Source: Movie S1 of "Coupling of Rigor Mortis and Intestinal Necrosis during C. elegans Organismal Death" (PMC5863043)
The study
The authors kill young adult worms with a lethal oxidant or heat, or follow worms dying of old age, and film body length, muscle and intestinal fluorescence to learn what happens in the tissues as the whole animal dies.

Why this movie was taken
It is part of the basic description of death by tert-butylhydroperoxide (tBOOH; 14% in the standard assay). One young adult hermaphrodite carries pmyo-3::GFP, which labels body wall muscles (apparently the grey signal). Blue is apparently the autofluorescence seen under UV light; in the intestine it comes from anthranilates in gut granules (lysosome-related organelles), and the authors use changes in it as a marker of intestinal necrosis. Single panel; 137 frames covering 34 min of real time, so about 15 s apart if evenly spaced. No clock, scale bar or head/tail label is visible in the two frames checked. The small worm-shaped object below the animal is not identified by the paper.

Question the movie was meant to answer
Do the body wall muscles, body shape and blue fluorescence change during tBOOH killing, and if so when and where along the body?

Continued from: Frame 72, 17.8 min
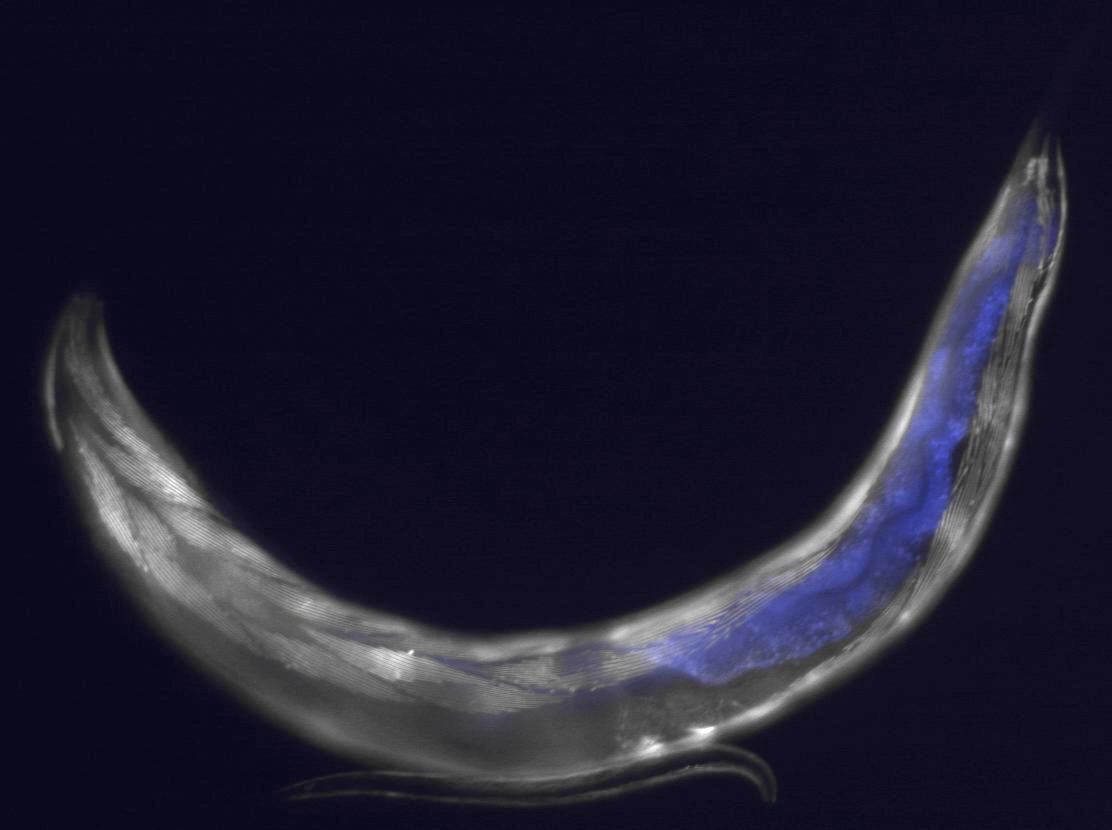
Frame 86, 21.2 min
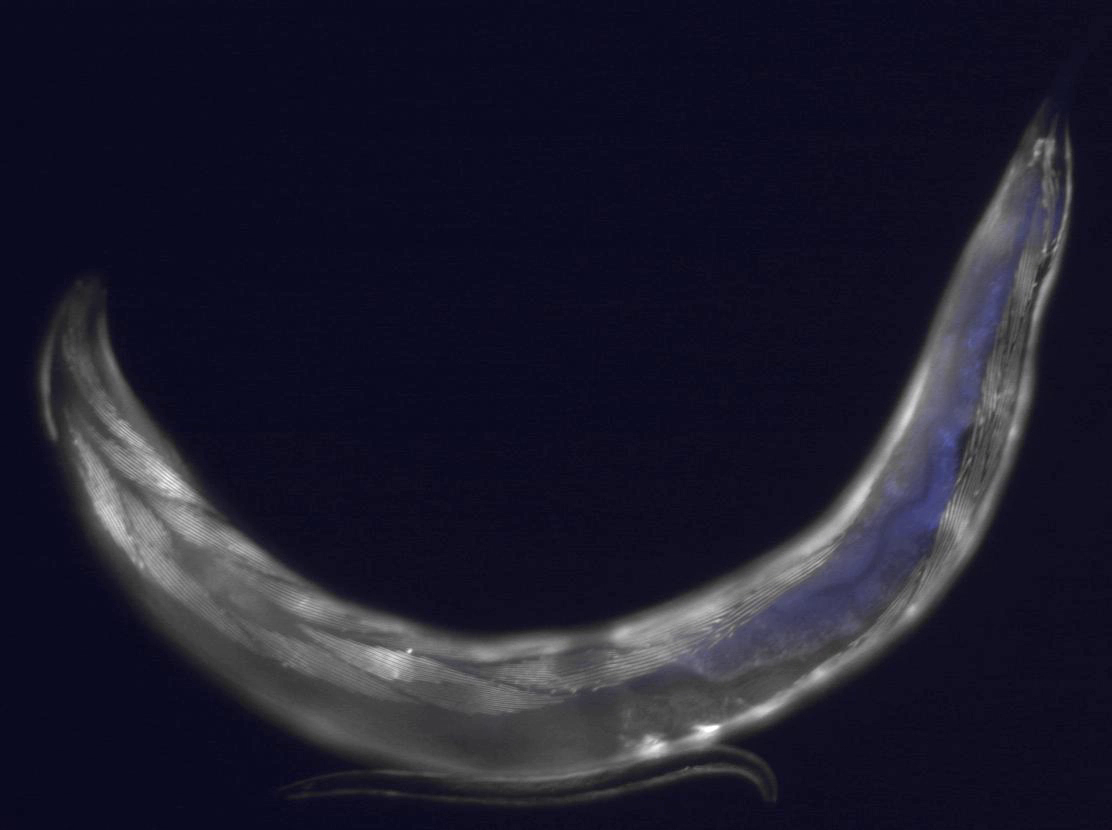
The necrotic intestine is now mainly losing the anthranilates it released. Fluorescence falls steadily along the whole posterior, without new cells brightening, and most remaining granules blur or disappear, so few intact stores seem left to sustain the signal. The loss is no longer simply head-to-tail: intestine dorsal to the vulva becomes nearly grey and the dorsal compartments fade strongly, while a strip ventral to the winding dark line stays brightest. Cells on either side of the gut may differ in when they ruptured or how fast they lose anthranilates, though depth could contribute. Leakage, oxidation and bleaching remain possible. The persistent line suggests that the gut keeps its gross architecture after its granules fail.

The vulva stays put while the tail and head tip continue outward, adding roughly another 3% behind the vulva. This slow, one-way extension strengthens the case for passive recoil as muscle tension fades. Striations and GFP persist, so the muscle has not visibly broken down.

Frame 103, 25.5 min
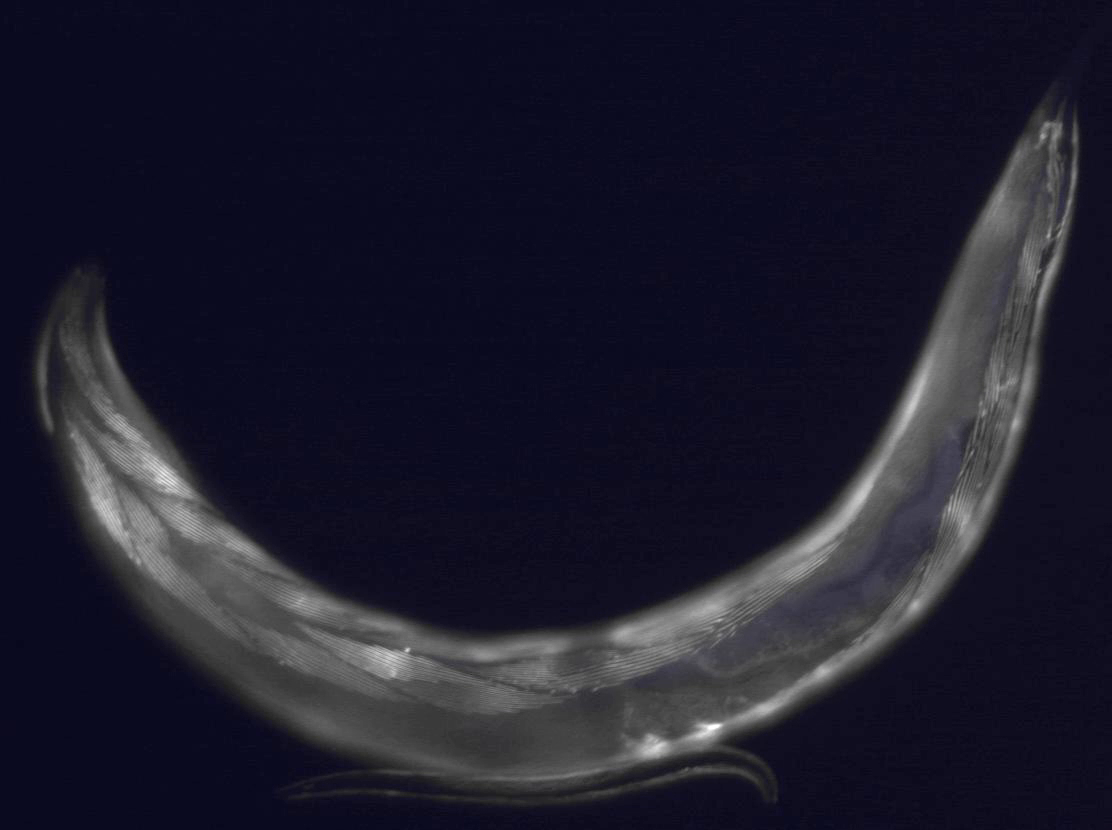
The necrotic intestine has now lost nearly all its released anthranilates. The remaining posterior glow falls steadily, mostly by about 23.5 to 24 min, with no new cell brightening, so few intact granules can be left to release more. Cells near the tail, among the last to light up, turn almost grey while the strip ventral to the winding dark line farther forward keeps a trace. This weakens failure order as the main determinant of fading; starting content, tissue thickness or leak rate probably matters too. Leakage, oxidation and UV bleaching remain unresolved. The dark line is still traceable, so the gut's gross form outlasts its fluorescence.

Passive re-extension probably continues, but more slowly: the tail and head tip edge outward around a stationary vulva, adding about 2% behind it. Muscle striations and GFP persist, showing preserved sarcomere order rather than survival, since GFP can outlast a cell's function.

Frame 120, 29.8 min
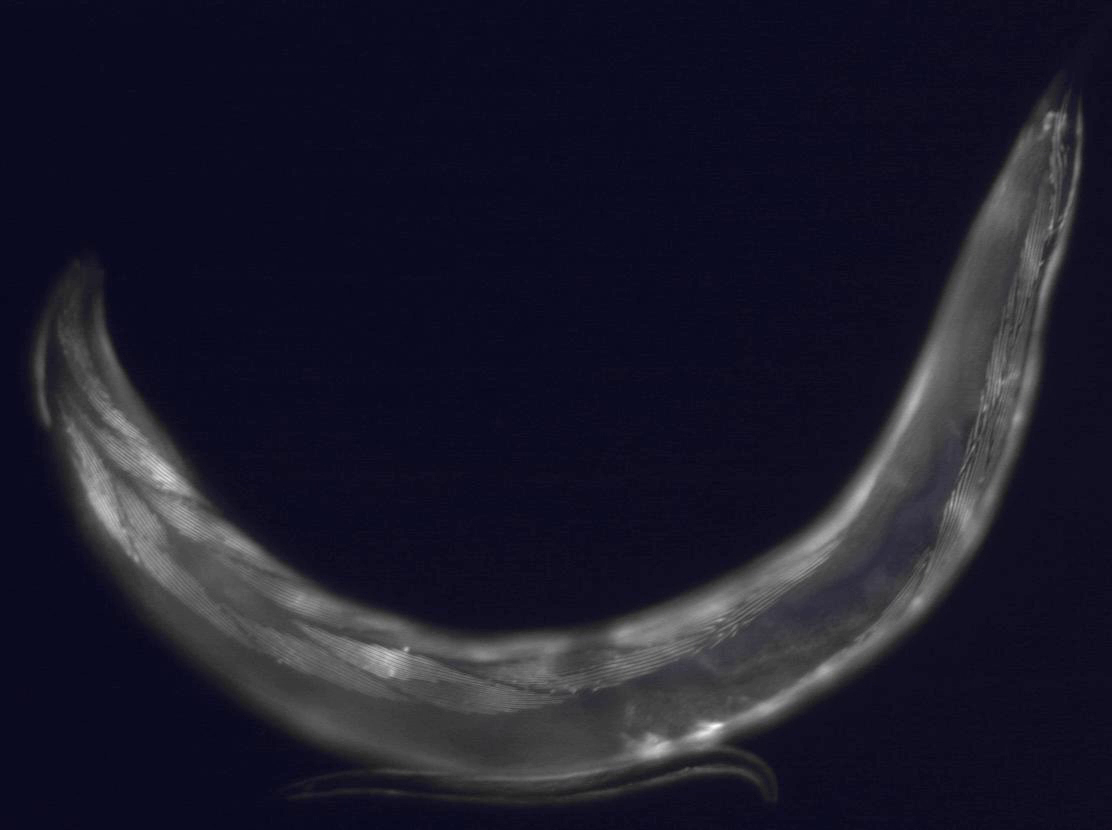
The intestine is now almost drained of released anthranilates. The last trace, in the strip ventral to the winding dark line, weakens slowly throughout the interval, with no cell brightening and no sudden step, so the granules are probably nearly spent as a source. The line is harder to follow mainly because the tissue beside it has lost its glow; this need not mean that the gut wall has collapsed. Leakage, oxidation and UV bleaching still cannot be separated.

The body continues its slow re-extension: the tail tip edges outward, the head tip moves slightly and the vulva stays put, adding only about 1 to 1.5% behind it over four minutes. This slowing fits elastic cuticle and remaining internal pressure approaching balance with slack or rigid muscle. There is no bending back and forth to suggest renewed muscle activity. Striations and GFP stay nearly unchanged, so the muscle's contractile lattice outlasts both the anthranilate burst and the contraction.

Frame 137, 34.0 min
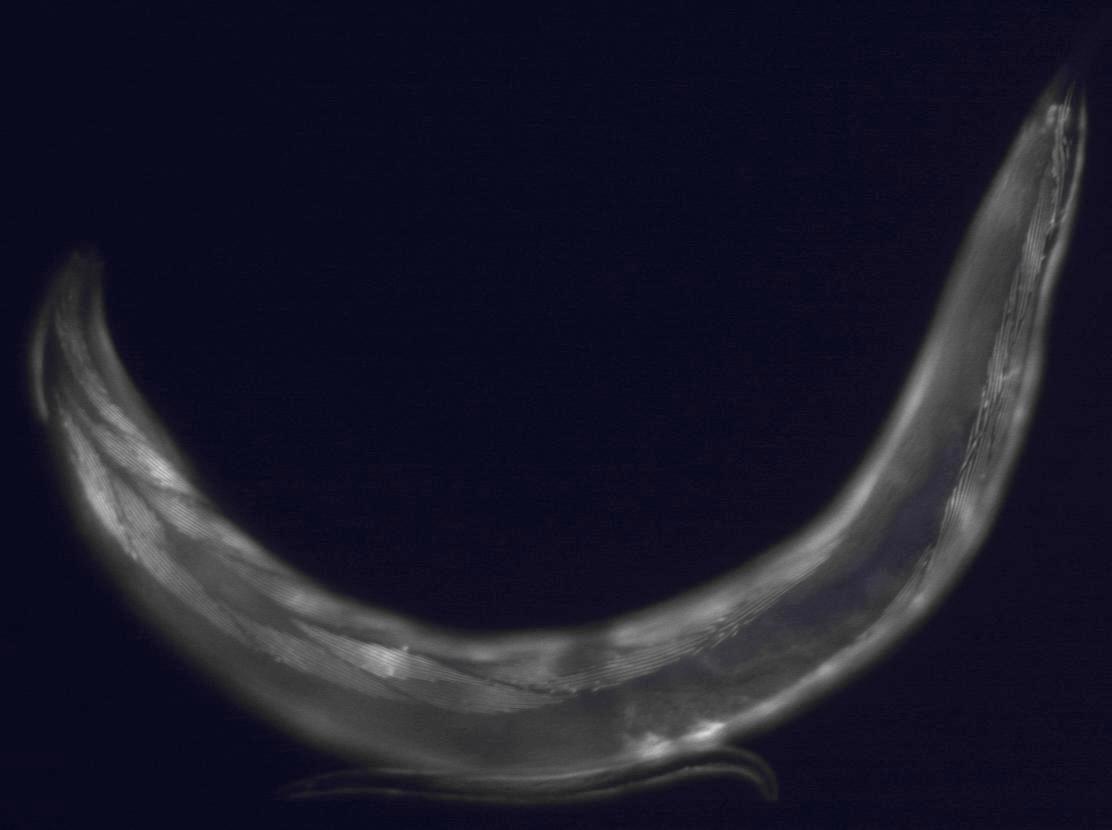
The dead or dying worm is now close to a mechanical and chemical end state. The intestine's last trace of released anthranilates, ventral to the fading dark line, weakens only a little more, and no cell brightens, so few granules with releasable contents probably remain. The head and tail tips still creep outward, by about 1% of body length together, around a stationary vulva without bending, which fits a passive cuticle settling as muscle tension runs out. Muscle striations and GFP are almost unchanged, so sarcomere order and a stable protein outlast function.

Across the movie, head muscle contraction began about half a minute or more before the first intestinal ring failed, and the two then spread together through the anterior. Posterior contraction began several minutes before clear necrosis there, while the anterior was already lengthening again, and the fluorescence burst faded as the whole body re-extended. This order fits spreading calcium or energy failure, but also oxidant acting on the anterior first; without calcium or ATP measurements, this movie cannot separate them.

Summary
The body wall muscles work against a pressurised cuticle, so lasting contraction shortens the worm. Gut granules store anthranilates, so a diffuse burst of fluorescence probably marks their rupture and intestinal necrosis. Until about 1.5 min the posterior still makes small movements, probably alive. The head begins to draw back by about 2 min, then faster from 2.5 min, and the first intestinal ring behind the pharynx (head identity probable) flares between 2.8 and 3.2 min. Anterior muscle shortens until about 7 min while successive intestinal cells fail, reaching the vulval level by 7.5 min. The front then stalls until about 11 min. From about 7.5 to 11 min the body holds at its shortest, about 84% of its starting length, but the anterior is already lengthening while the posterior, at first dragged, shortens itself by nearly a tenth. The first ring's glow is almost gone by 10.8 min. Posterior intestine fails between 11 and 16 min as the rest of the anterior glow fades. From about 13 min the whole body re-extends, reaching about 95% of its starting length by 34 min, when almost no fluorescence remains although GFP and striations persist. Calcium overload and energy loss are plausible causes, unmeasured here.

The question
The movie answers yes for body shape and fluorescence, clearly for this worm; muscle changes length but keeps its GFP. Body shape changes first near the head (about 2 to 7 min); compare 0.0 and 5.0 min. Fluorescence rises behind the pharynx from 2.8 min, fills the anterior intestine by 9.8 min and nearly the whole posterior by 15.8 min, then fades by 34.0 min. Muscle GFP is not lost: after the burst it dims only slowly, by about 10% overall and more in some cells, and striations stay visible. Head contraction starts about half a minute or more before the first flare, and probable posterior contraction (from about 7 min) precedes clear necrosis there. Cause, the moment of death and generality are not answered: this is one worm, without an untreated control, calcium or ATP reporter.

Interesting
1. Re-extension is uneven. By 34 min the tail is nearly back at its starting position and the stretch behind the vulva is a few per cent longer than before contraction, but the vulva stays displaced headward and the stretch from head to mid-body is still about 15% short. Anterior muscle may keep residual tension, its pressure stretching the slack posterior; swelling is an alternative. The asymmetry is fairly certain, its cause is not. Test: measure segment lengths and volume, and puncture worms to release pressure.

2. Necrosis pauses dorsal to the vulva, then a compartment near the tail lights up before the gap fills. This could reflect cell-specific thresholds, or parallel oxidant damage rather than simple relay. In earlier work the fluorescence wave needed the innexin INX-16, and a second mid-body focus sometimes appeared (PMC3720247). Moderate confidence, given depth effects. Test: image intestinal calcium in innexin mutants under tBOOH and apply tBOOH locally to head or tail.

3. Intact posterior granules lose roughly 40 to 45% of their fluorescence between 0.0 and 5.8 min, steadily from the first frame and long before their cells flare. The fading is fairly certain; its cause is not. UV bleaching or early oxidation could explain it, and bleaching would also shape the later fade. Test: vary UV exposure and film untreated worms.

